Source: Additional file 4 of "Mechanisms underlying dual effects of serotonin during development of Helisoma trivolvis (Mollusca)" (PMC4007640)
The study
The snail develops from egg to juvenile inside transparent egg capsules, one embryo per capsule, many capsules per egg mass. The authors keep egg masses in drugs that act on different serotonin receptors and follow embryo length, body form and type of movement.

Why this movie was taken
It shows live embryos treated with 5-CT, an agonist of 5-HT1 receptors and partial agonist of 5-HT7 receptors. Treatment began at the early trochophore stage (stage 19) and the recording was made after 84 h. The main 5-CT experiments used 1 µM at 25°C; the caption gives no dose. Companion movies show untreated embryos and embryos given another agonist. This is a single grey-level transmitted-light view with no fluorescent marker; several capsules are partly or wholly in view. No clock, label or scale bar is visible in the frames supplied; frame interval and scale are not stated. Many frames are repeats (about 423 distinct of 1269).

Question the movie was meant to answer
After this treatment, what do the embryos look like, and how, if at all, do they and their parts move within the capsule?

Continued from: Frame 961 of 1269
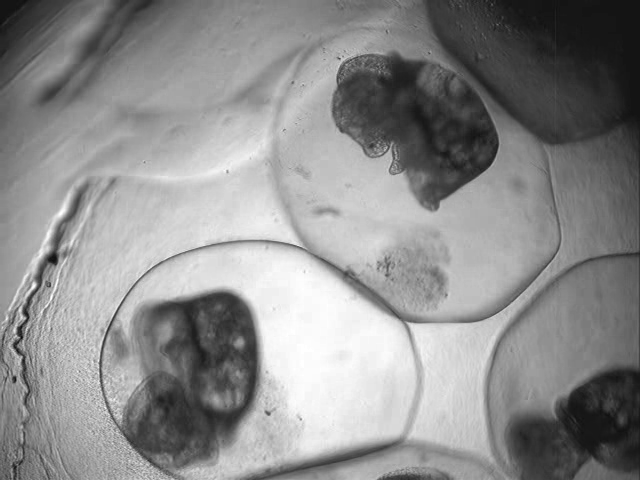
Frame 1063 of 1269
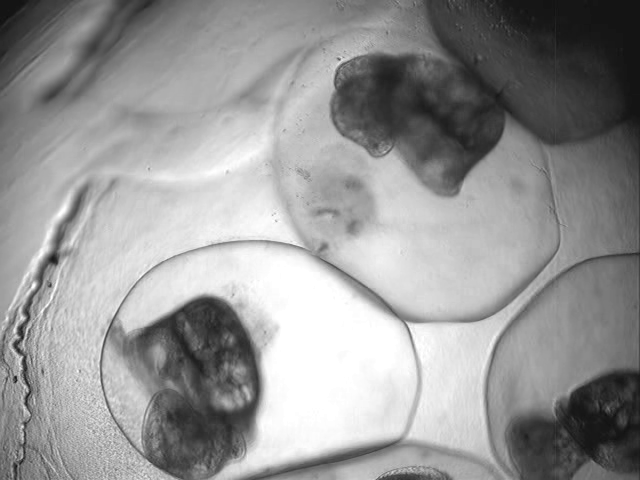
The lower embryo repeats its rocking. Its visceral mass rolls until the pale crescent opens and the groove is obscured, pauses, then turns until the groove returns and the crescent narrows. This second cycle strengthens the case for slow muscular twisting at the neck, though wobble against the wall remains possible. The head-foot itself moves on along the capsule wall during the interval, in keeping with slow gliding. The particulate cloud passes along the body to its far end, travelling much farther than the body turns, so cilia must be pumping fluid rather than the embryo merely dragging it.

The upper embryo's head-foot holds still while its visceral mass rolls, hiding the pointed lobe and exposing a groove like its neighbour's. That shared groove is probably the normal boundary between mantle and albumen-laden tissue. The granules drift opposite to the visceral mass's swing, past the fixed streak, again indicating local ciliary or return currents. No regular heartbeat can be picked out in this interval.

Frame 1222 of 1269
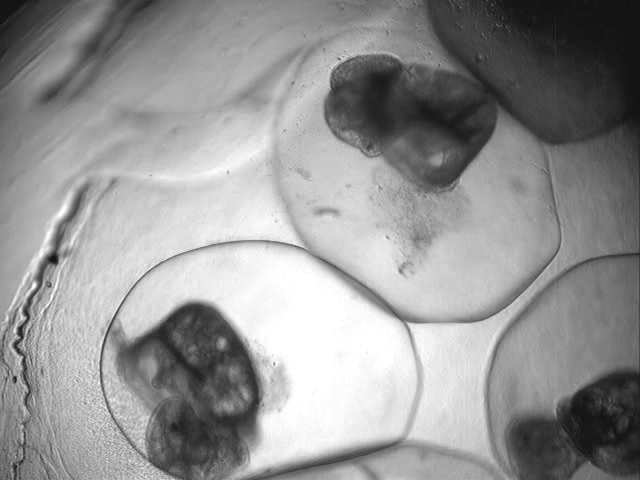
The lower embryo goes almost still, and a faster rhythm can then be seen inside it. While the body holds one position, one small patch at the inner edge of the pale crescent dims and brightens about every 12 to 15 frames over four cycles, and the surrounding tissue changes little. This is probably a beating heart, since it repeats the rhythm of the patch seen earlier in this animal; the heart's outline is not resolved and the rate per second is unknown. Around this quiet spell the embryo again rolls its crescent open and its groove out of sight, then brings the groove back, a third slow rocking cycle with the head-foot nearly stationary, which fits muscular twisting.

Cilia are probably driving a recirculating flow in the same capsule: the particulate cloud leaves the visceral mass, gathers into a rounded patch in open fluid, then returns to the flank nearer the head-foot, while the body hardly shifts. The cloud's cohesion suggests mucus-bound particles or trapping in a slow eddy.

The upper embryo swings its visceral mass out and back, briefly revealing the pointed lobe, then rolls faster. A bright patch opens inside the presumed collar, perhaps a mantle-cavity space. Granules sweep past the collar and draw out into a trailing clump. A further embryo, only just in view before, moves out of sight, so movement under 5-CT is not limited to the two main animals.

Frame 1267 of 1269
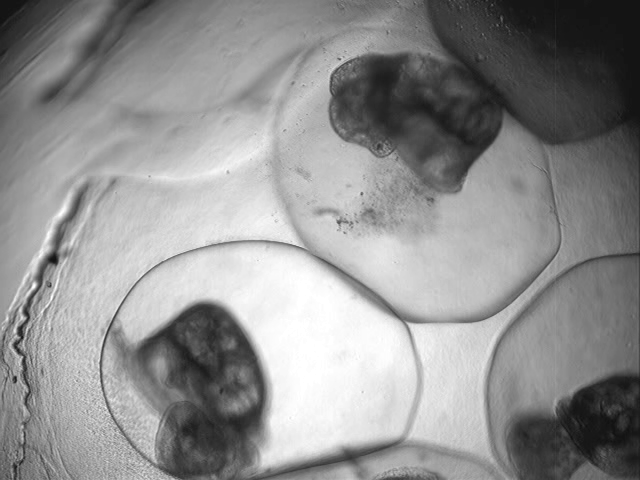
Slow turning and fluid stirring continue to the end of the recording, so cilia and the slower body movements both still work after 84 h in 5-CT. The lower embryo's visceral mass and head-foot shift together, while its groove blurs as the body rolls. Its particulate cloud shrinks against the flank and disappears over or under the body. One dark granule then crosses the visceral mass against the shift of the pale cells, probably carried by a ciliary current, although a pigment spot on another surface is possible.

The upper embryo's small clear head bulge, with its dark spot, sharpens into a ringed form, strengthening the case for an eye. Its bright patch dims as the mantle region rolls, while granules sweep toward the fixed streak.

The further embryo rolls or drifts back into view. Both main embryos keep the head-foot outside the presumed collar, but untreated stage 26 embryos in the companion movies do so too, with the same neck, flared mantle edge and partitioned albumen cells. Nothing here therefore shows an obvious deformity, and slowing cannot be assigned to 5-CT without a time scale.

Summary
Each embryo moves inside its own capsule by a mixture of actions. Both show the same body plan: head-foot with a pair of probable eyes on clear bulges, narrow neck, and visceral mass with pale, probably albumen-laden cells and a flared mantle collar. The upper embryo shows an eye spot from frame 1, turns its head-foot out of view by frame 256, and makes its fastest turn at about 322–380, bringing the head-foot back. From about 484 it swings its visceral mass back and forth about the neck, by 10 to 25 degrees each way, while its head moves much less. The lower embryo keeps its head-foot by the capsule wall and carries it from one side of the capsule to nearly the opposite side, most obviously at 781–838, as slow gliding would. From 838 to 1222 its visceral mass rocks repeatedly. One small patch inside it pulses every 12–15 frames at about 553–604 and 1081–1135, probably a heartbeat. Particles circulate in both capsules, sometimes against the body's turn, so cilia probably also pump fluid. The two embryos' speeds do not rise and fall together, so each is driven separately.

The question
After 84 h in 5-CT the embryos are alive, well differentiated and motile. They have probable eyes (1, 361, 394, 436), a head-foot that stays by the wall (lower embryo, 112–1267) and parts that move relative to each other (484–961), which points to working muscle; a heartbeat is probable but rests on a few cycles. In form they resemble the untreated stage 26 embryos of the companion movies, which also carry the head-foot outside the collar. On screen they are about as long as the untreated gliding embryo and longer than embryos given RS67333, if magnification is equal. That RS67333 movie, whose caption reports no eyes, heartbeat or muscle contraction, shows an embryo circling its capsule as one rigid body; these embryos do not. The movie therefore suggests that 5-CT let development reach the metamorphic, gliding phase without obvious deformity. With no scale or time base and few animals, a small delay, acceleration or slowing cannot be measured. Full withdrawal of the head-foot is not seen.

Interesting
1. Two serotonin agonists given from the same stage leave very different animals: 5-CT embryos have probable eyes and bend at the neck, whereas RS67333 embryos are small and swim rigidly. The receptors each drug engages may have opposite or unequal effects on passage to metamorphosis. I am fairly confident of the difference between movies, less of the cause. Dose series with selective blockers, scored for stage in sibling capsules, would test it.

2. Particles move farther than, or against, the nearby body (frames 484–523 and 961–1222). Cilia may keep pumping fluid after the foot takes over locomotion, preserving mixing and oxygen supply. Confidence is moderate. High-speed imaging of cilia with tracer beads, with and without 5-CT, would separate pumping from drag.

3. The probable heartbeat shows only when the lower embryo holds still and the right region faces us. Its absence elsewhere is therefore weak evidence, because body swings swamp it. Confidence is moderate. Timed recordings of held embryos, treated and untreated, would give the rate and show whether 5-CT changes it.

